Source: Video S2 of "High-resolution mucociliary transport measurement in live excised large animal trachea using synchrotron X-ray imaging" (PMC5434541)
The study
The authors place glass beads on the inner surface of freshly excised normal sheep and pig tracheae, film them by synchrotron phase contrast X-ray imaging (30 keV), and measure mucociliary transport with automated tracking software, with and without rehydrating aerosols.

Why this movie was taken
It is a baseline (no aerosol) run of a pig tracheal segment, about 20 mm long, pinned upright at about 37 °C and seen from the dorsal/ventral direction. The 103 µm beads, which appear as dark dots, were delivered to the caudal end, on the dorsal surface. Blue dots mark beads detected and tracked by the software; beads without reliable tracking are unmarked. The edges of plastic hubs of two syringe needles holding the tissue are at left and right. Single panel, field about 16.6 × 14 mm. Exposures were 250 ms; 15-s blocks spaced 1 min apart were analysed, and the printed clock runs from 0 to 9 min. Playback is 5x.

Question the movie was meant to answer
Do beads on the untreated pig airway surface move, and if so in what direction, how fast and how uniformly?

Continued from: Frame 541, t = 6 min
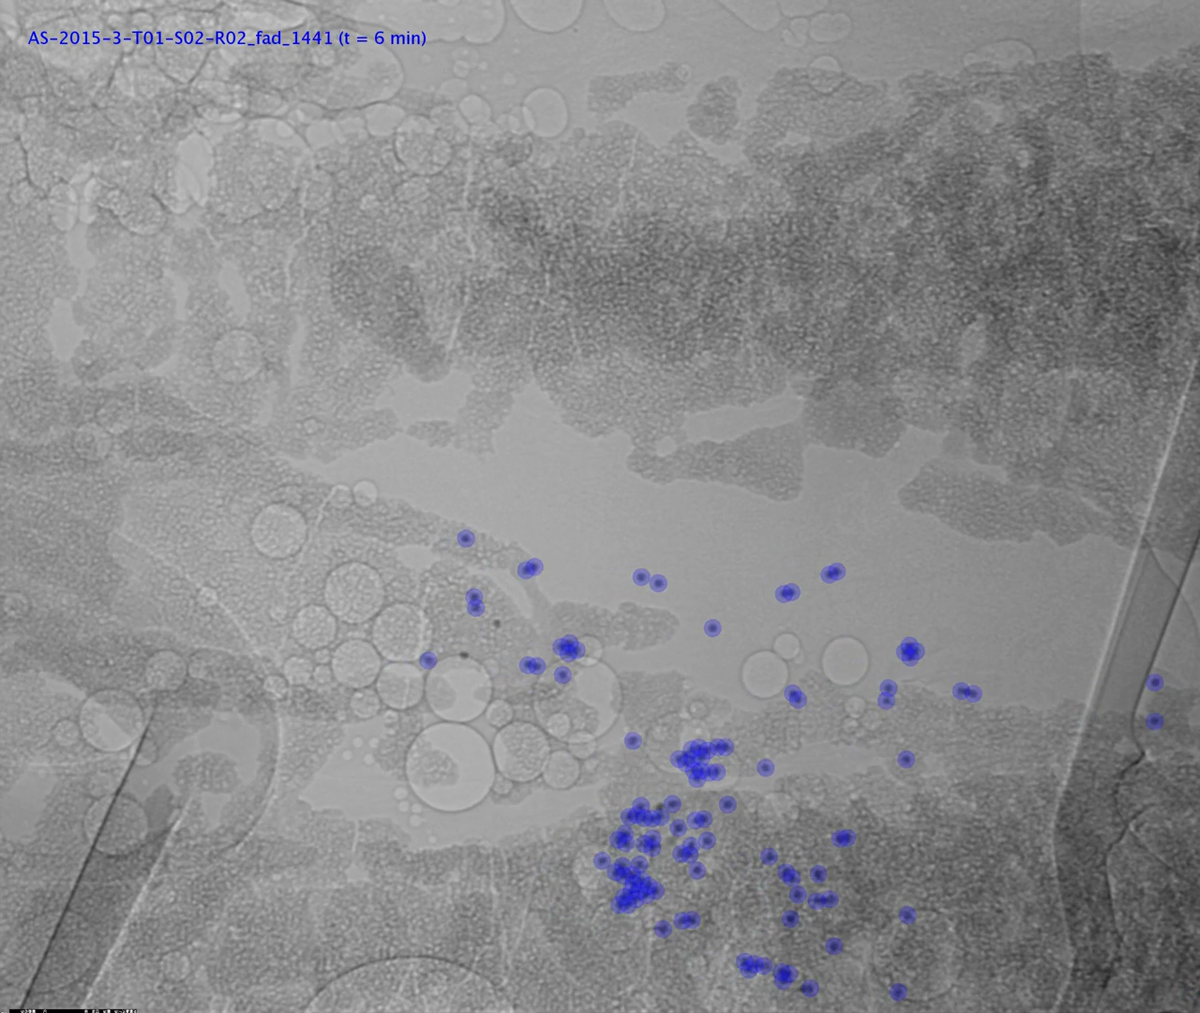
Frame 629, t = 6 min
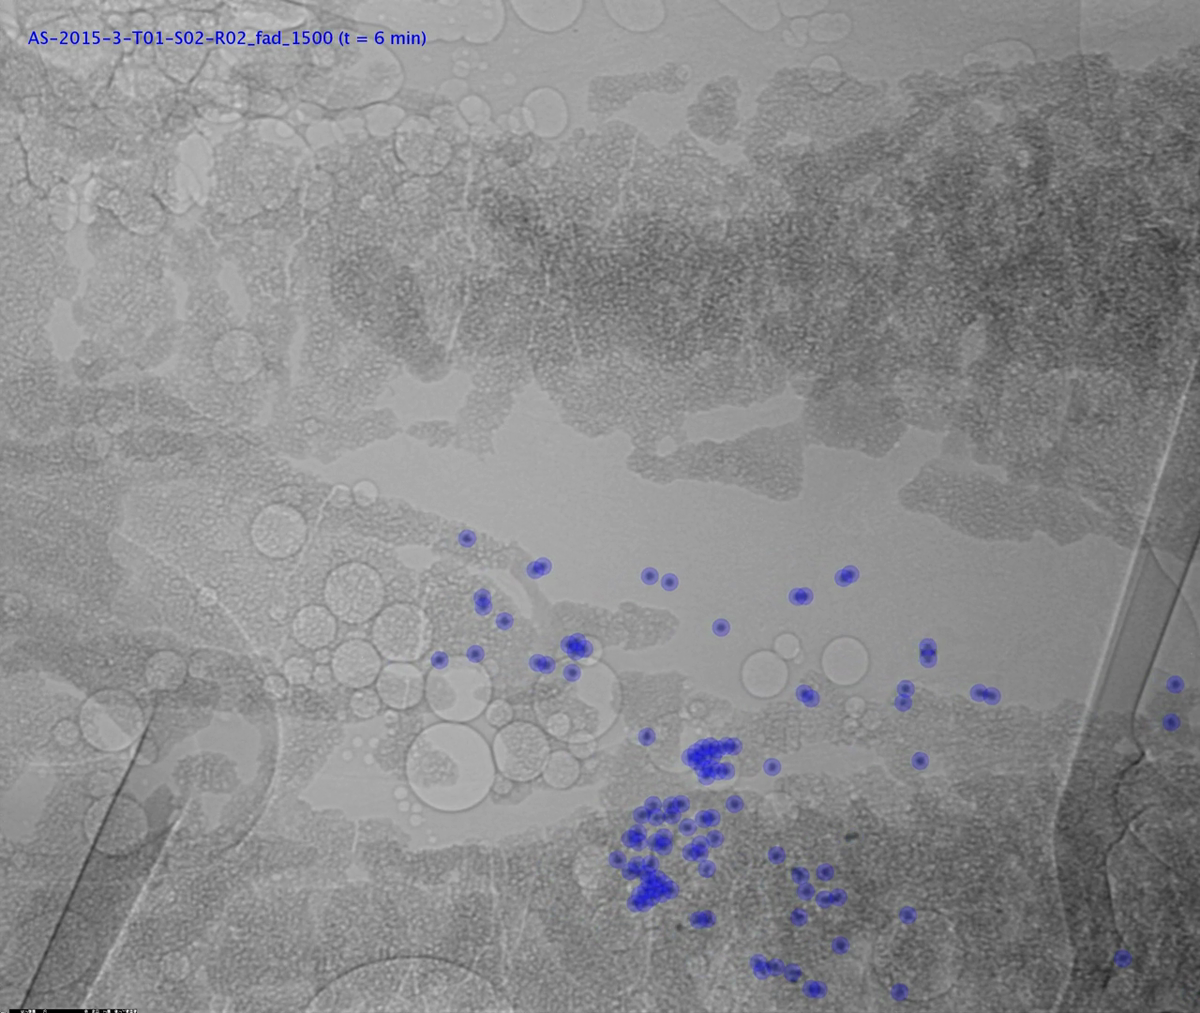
The cilia keep the mid-segment belt at full pace. Over about 15 s the tight cluster and three nearby groups ahead of and beside it each advance 0.2-0.25 mm (0.8-1.0 mm/min), and the two leaders over the far hub make 0.85-1.1, so the belt is fluctuating around 1 mm/min with no clear ciliary fading. The cluster shows fewer marks at the end, but this is lost tracking rather than evidence of break-up.

Lower on the wall, rear clumps and their trailing singles gain about 0.2 mm (0.8-0.9 mm/min), while beads a few millimetres ahead gain only 0.08-0.12 mm, and two singles farther on barely move, one of them at the rim of the fixed bubble outline. The rear is crossing ground over which the swarm's own front beads made only 0.1-0.25 mm/min in the first three minutes. The front's lag was therefore probably a weak hold of moving mucus on those beads, or mucus that had not yet got going, rather than permanently poor cilia beneath them. Slower epithelium may still lie farther ahead. The central clump holds 0.6 mm/min and closes on the slower single ahead.

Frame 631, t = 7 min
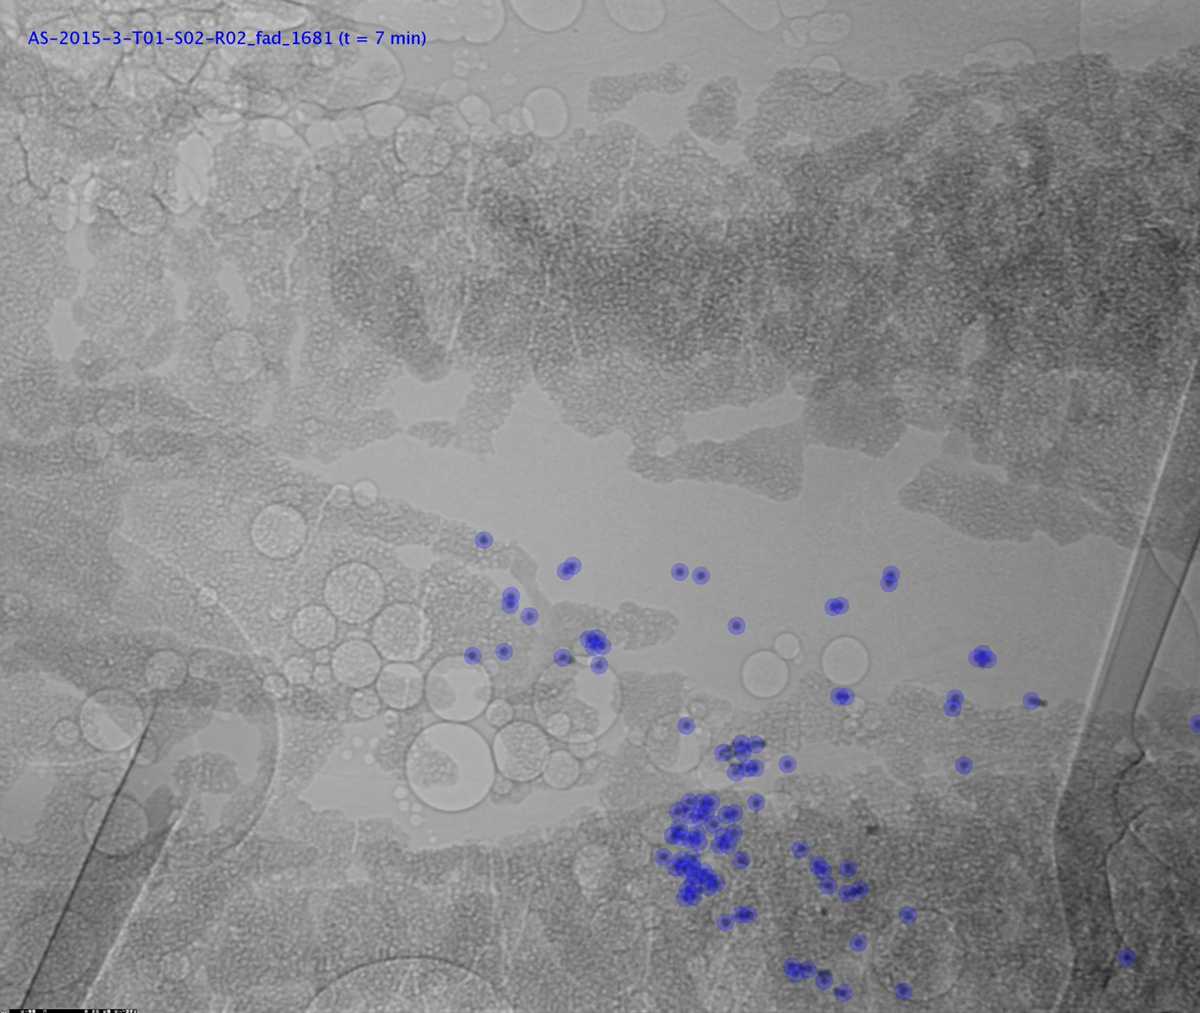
The cilia still carry the mid-segment belt at about 1 mm/min, while the swarm packs tighter behind its own slower front. Over about 45 s by frame number, the tight cluster gains about 0.75 mm and its close neighbours 0.7 mm, so the belt shows no clear ciliary fading.

One leader leaves over the far hub, probably carried out; its companion gains only about 0.35 mm, so it has slowed locally.

In the swarm, rear clumps advance about 0.65 mm but front beads only 0.3 mm, shortening the lower group from roughly 1.4 to 1.1 mm. Beads farther ahead also make just 0.3-0.5 mm, and one single does not move, consistent with mucus piling up against resistance. The central clump holds 0.6 mm/min.

Two touching pairs turn as they travel, one from slanted to nearly upright, so the cilia and mucus probably push unevenly even across a bead's width, through local shear or drag on one side.

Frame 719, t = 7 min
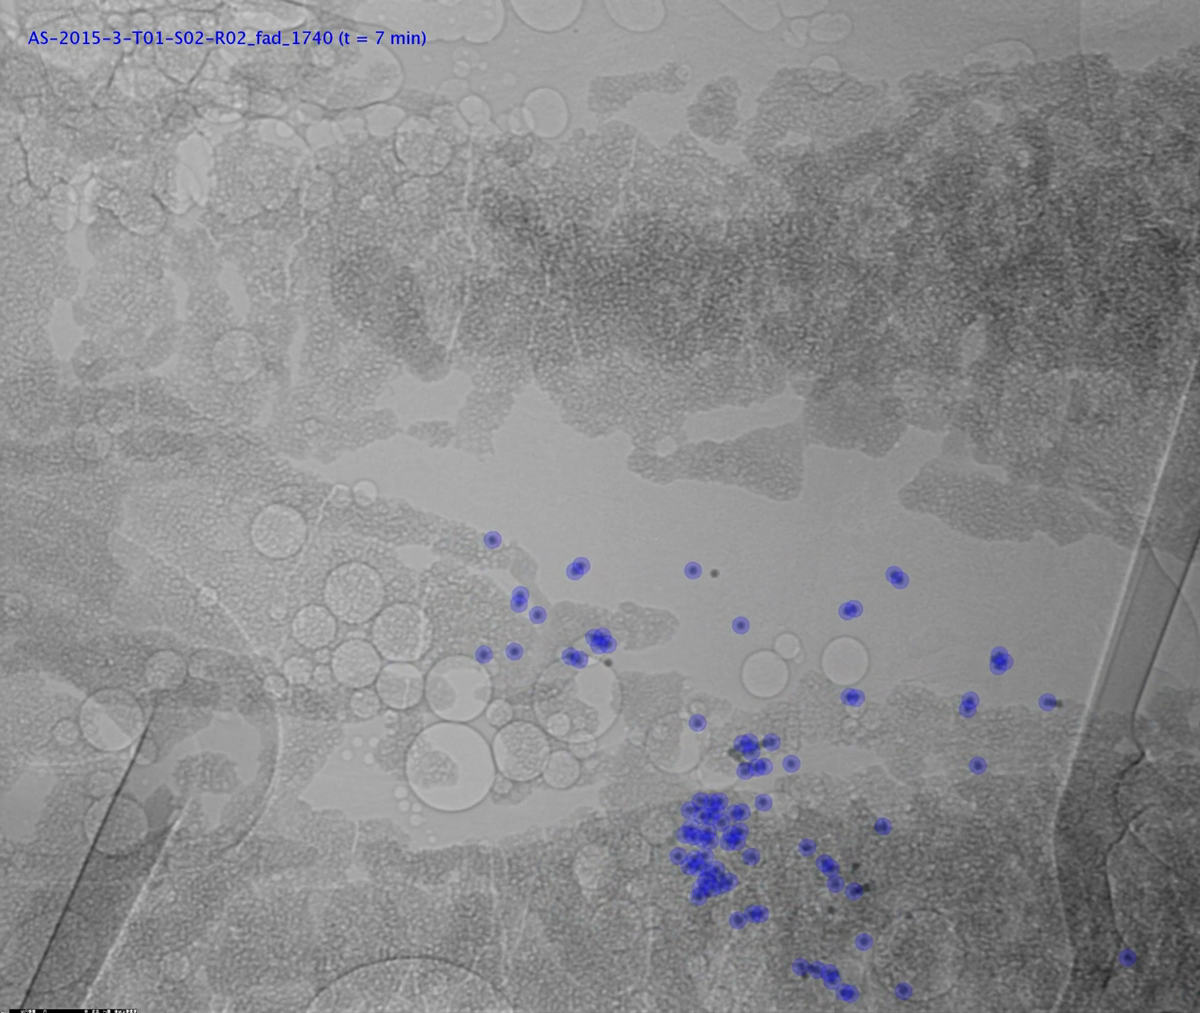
The cilia are still propelling mucus at seven minutes, but transport across most of the load has slowed for the first time. Of 110 beads followed from the block a minute earlier, 64 are slower and only 12 faster, and typical speed falls from about 0.62 to 0.52 mm/min. Mild drying, cooling or a weaker beat would fit, as would beads reaching slower ground; the movie records none of these directly. The belt is least affected: over about 15 s the tight cluster gains 0.23-0.25 mm (0.9-1.0 mm/min) and its close neighbours about 0.2 mm. The remaining leader, which had slowed over the far hub, reaches the field edge and disappears, probably carried out.

Mucus shear within the belt is visible in one touching pair: its lower bead advances about 0.15 mm and its upper bead only 0.05 mm, turning it from nearly upright to oblique. The faster cluster lies below it, so this turn fits a gradient in mucus speed across the airway.

The swarm keeps packing. Its rear edge moves about 0.2 mm but its front only 0.1 mm, shortening it to roughly 1.0 mm, while beads farther ahead creep at 0.3-0.5 mm/min. A single at the lower bubble's rim and another over the far hub do not move.

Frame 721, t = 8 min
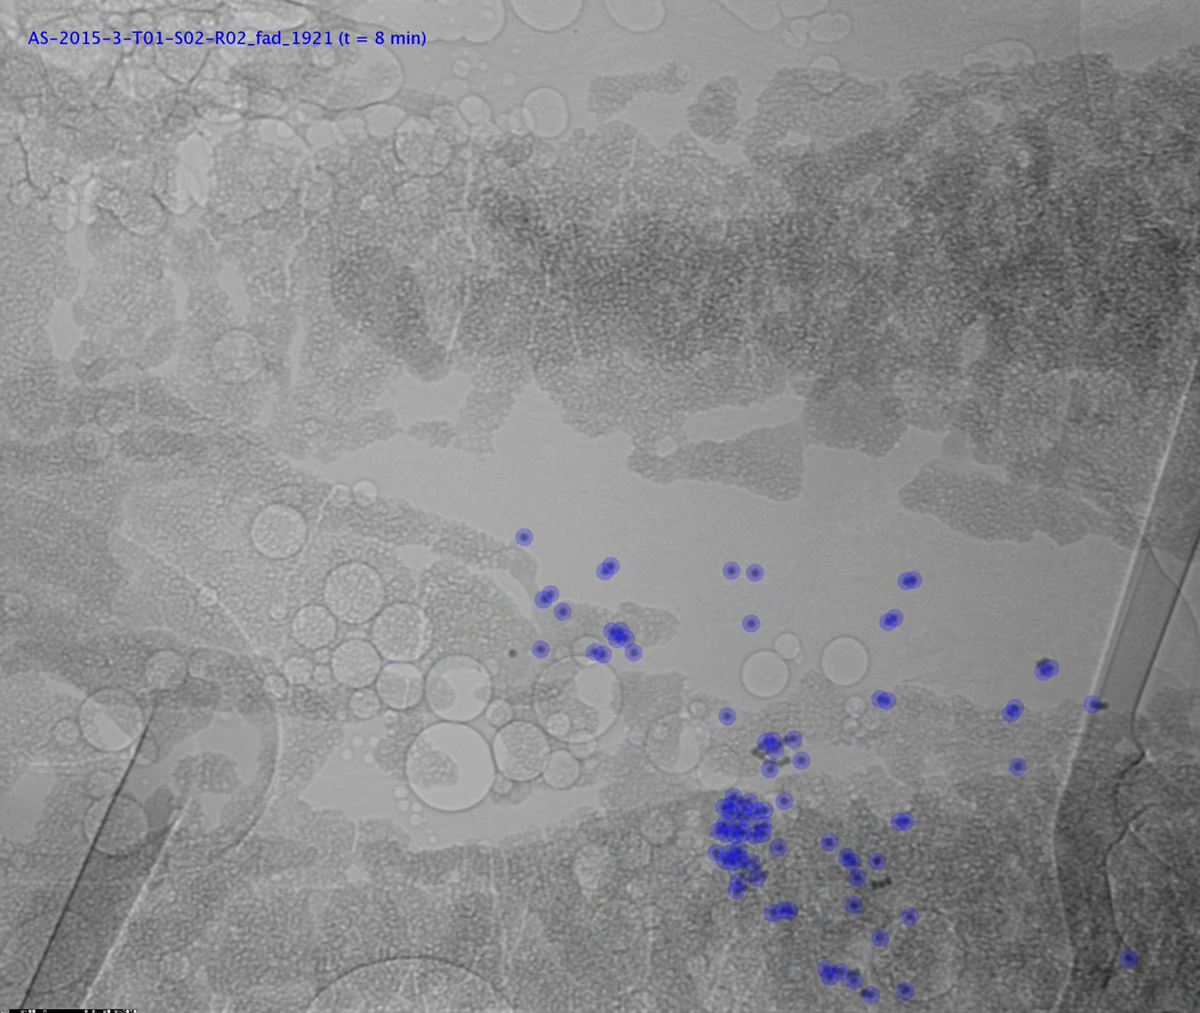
The cilia are still transporting mucus in the same direction, but the modest slowing persists and now reaches the belt. Over about 45 s by frame number, the tight cluster gains 0.64 mm (0.85 mm/min), against 0.75 mm in the last comparable interval. The swarm's rear edge gains about 0.5 mm, down from 0.65, and the central clump about 0.33 mm (0.45 mm/min), down from 0.43. Drying mucus or declining ciliary beat could explain it, yet beads ahead of the swarm keep about 0.4 mm/min and two beads higher on the wall speed up, so slowing is not uniform.

Mucus shear persists across the surface. Higher on the wall, those two beads gain about 0.55 mm and draw level with a single half a millimetre or more away that gains only 0.15. Farther ahead, one pair gains about 0.17 mm and turns nearly level while the pair behind gains nearly 0.6 mm.

The swarm packs to roughly 0.9 mm. The singles near the lower edge and over the far hub remain fixed.

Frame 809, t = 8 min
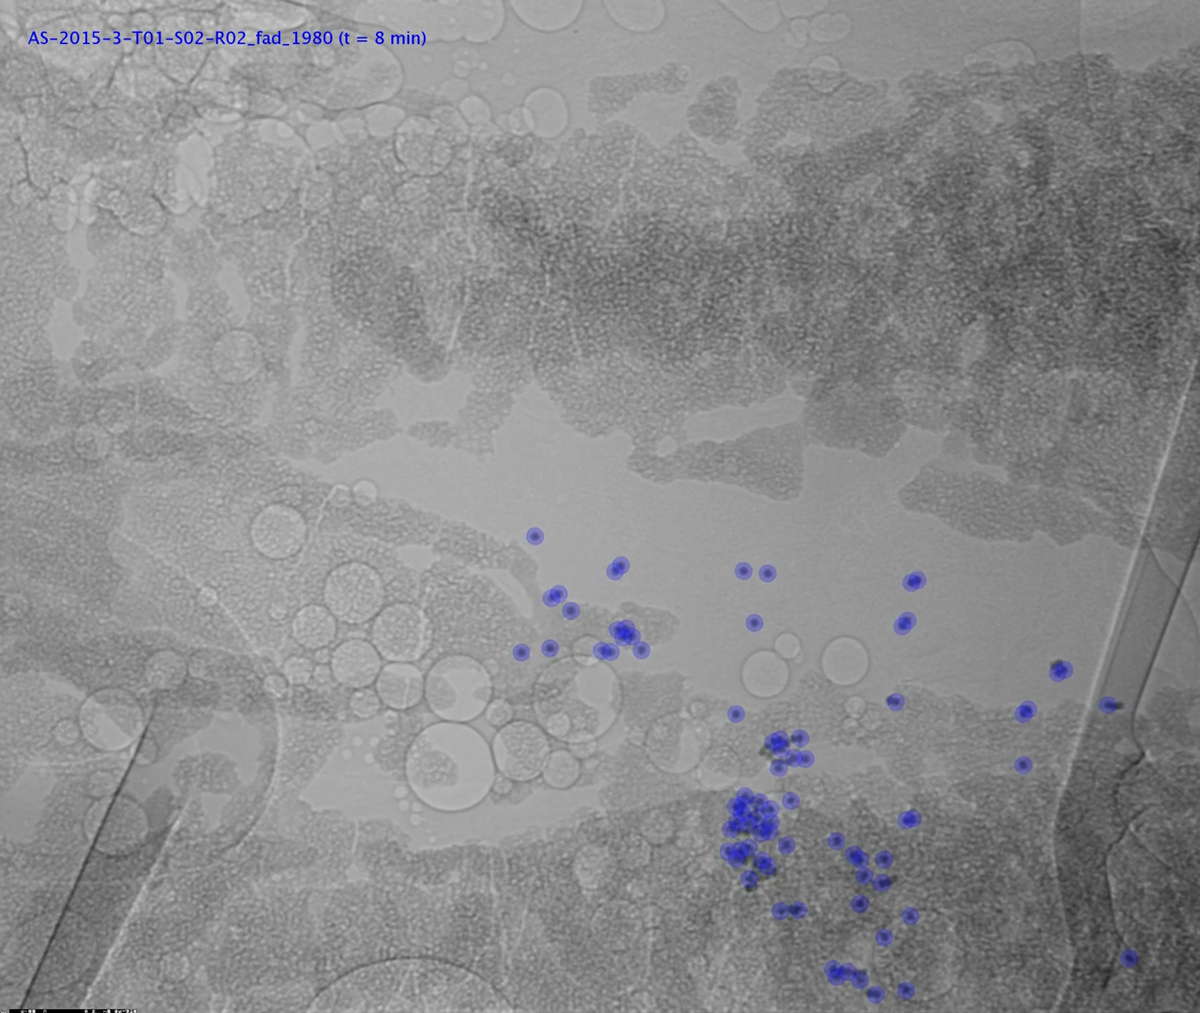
The cilia are still moving the load, a little more slowly: compared with the block a minute earlier, 67 of about 100 beads are slower and 16 faster, and typical speed slips from about 0.52 to 0.46 mm/min. Over about 15 s, the tight cluster nearing the far hub gains about 0.2 mm (0.8 mm/min), little changed from the preceding 45 s, and a bead group over the hub moves similarly. The swarm's rear edge gains about 0.15 mm (0.6 mm/min) and its front about 0.1 mm, so it still packs, while the central clump makes about 0.35-0.4 mm/min. Such a shallow, widespread decline could come from slight drying, weaker beating or slower ground, and argues against rapid failure.

Mucus shear higher on the wall is stable: two beads gain about 0.17 mm while the single beside them gains 0.05. Farther ahead, one pair gains about 0.2 mm and draws nearly level with another, half a millimetre away, that gains only 0.07-0.09. Upstream, a loose group moves together at roughly 0.3-0.5 mm/min, consistent with a cohesive but slower mucus patch. The fixed singles still do not move.

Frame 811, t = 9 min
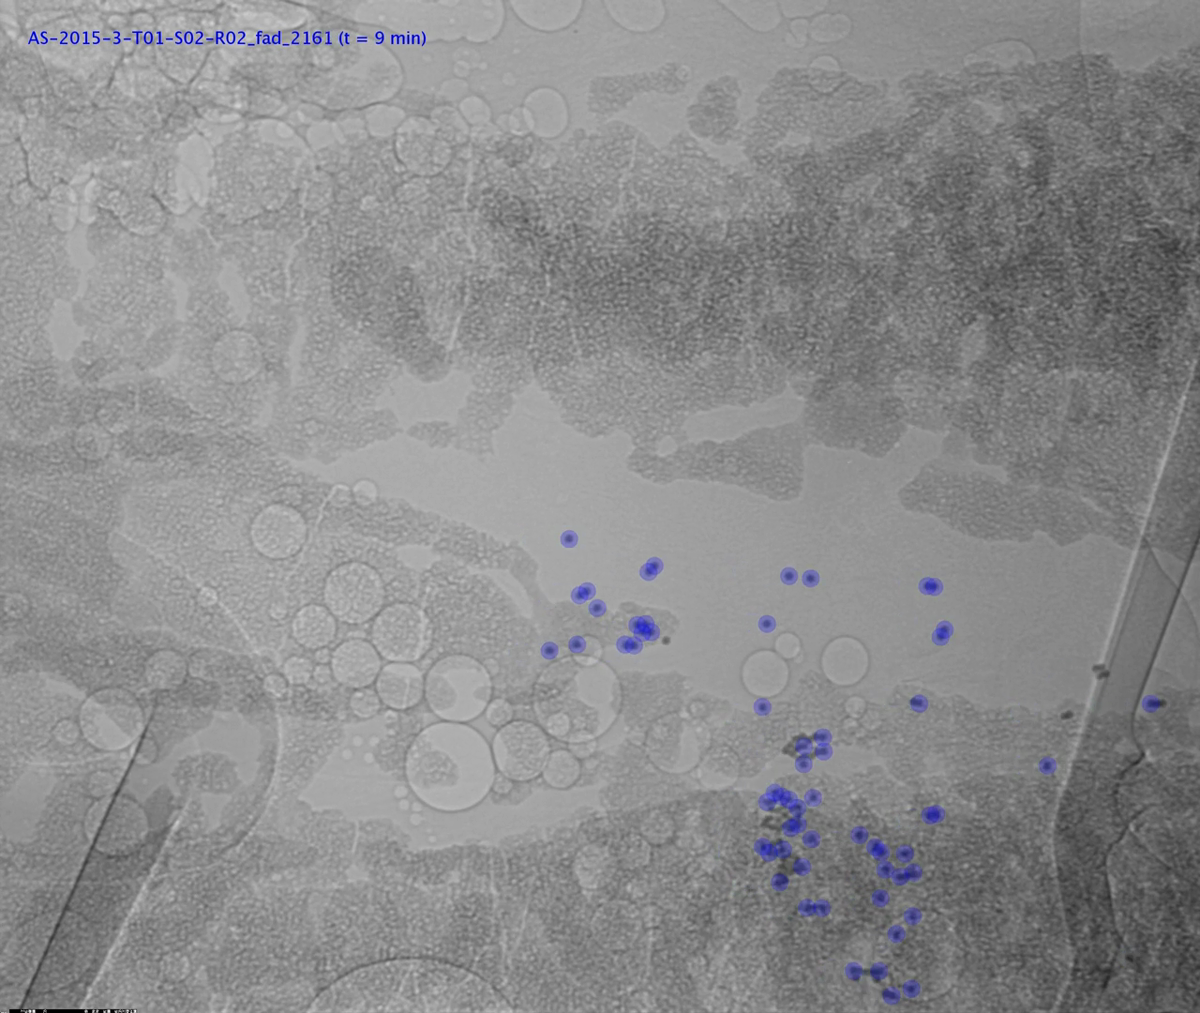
The cilia are still moving the load the same way at nine minutes, and the speed change remains uneven. Over about 45 s by frame number, the tight cluster reaches the far hub's outline after gaining about 0.56 mm (0.75 mm/min), and the swarm's rear edge gains 0.47 mm. Both are slightly below the last comparable interval. The central clump (0.33 mm) and the two faster beads higher on the wall (0.6 mm) have not slowed, which favours local changes in mucus or ciliary drive over general failure, though mild drying remains possible.

Mucus shear now shows as overtaking: those two beads pass the single below them, which gains 0.18 mm, and farther ahead one pair gains about 0.55 mm and passes another that gains 0.2. The upstream group is no longer fully cohesive, with its trailing and upper beads gaining 0.4-0.45 mm against 0.3 for its cluster.

The lower swarm packs to about 0.7 mm, while a single ahead stays fixed, probably by adhesion. Missing marks on the tight cluster and swarm are lost tracking, since the beads remain visible.

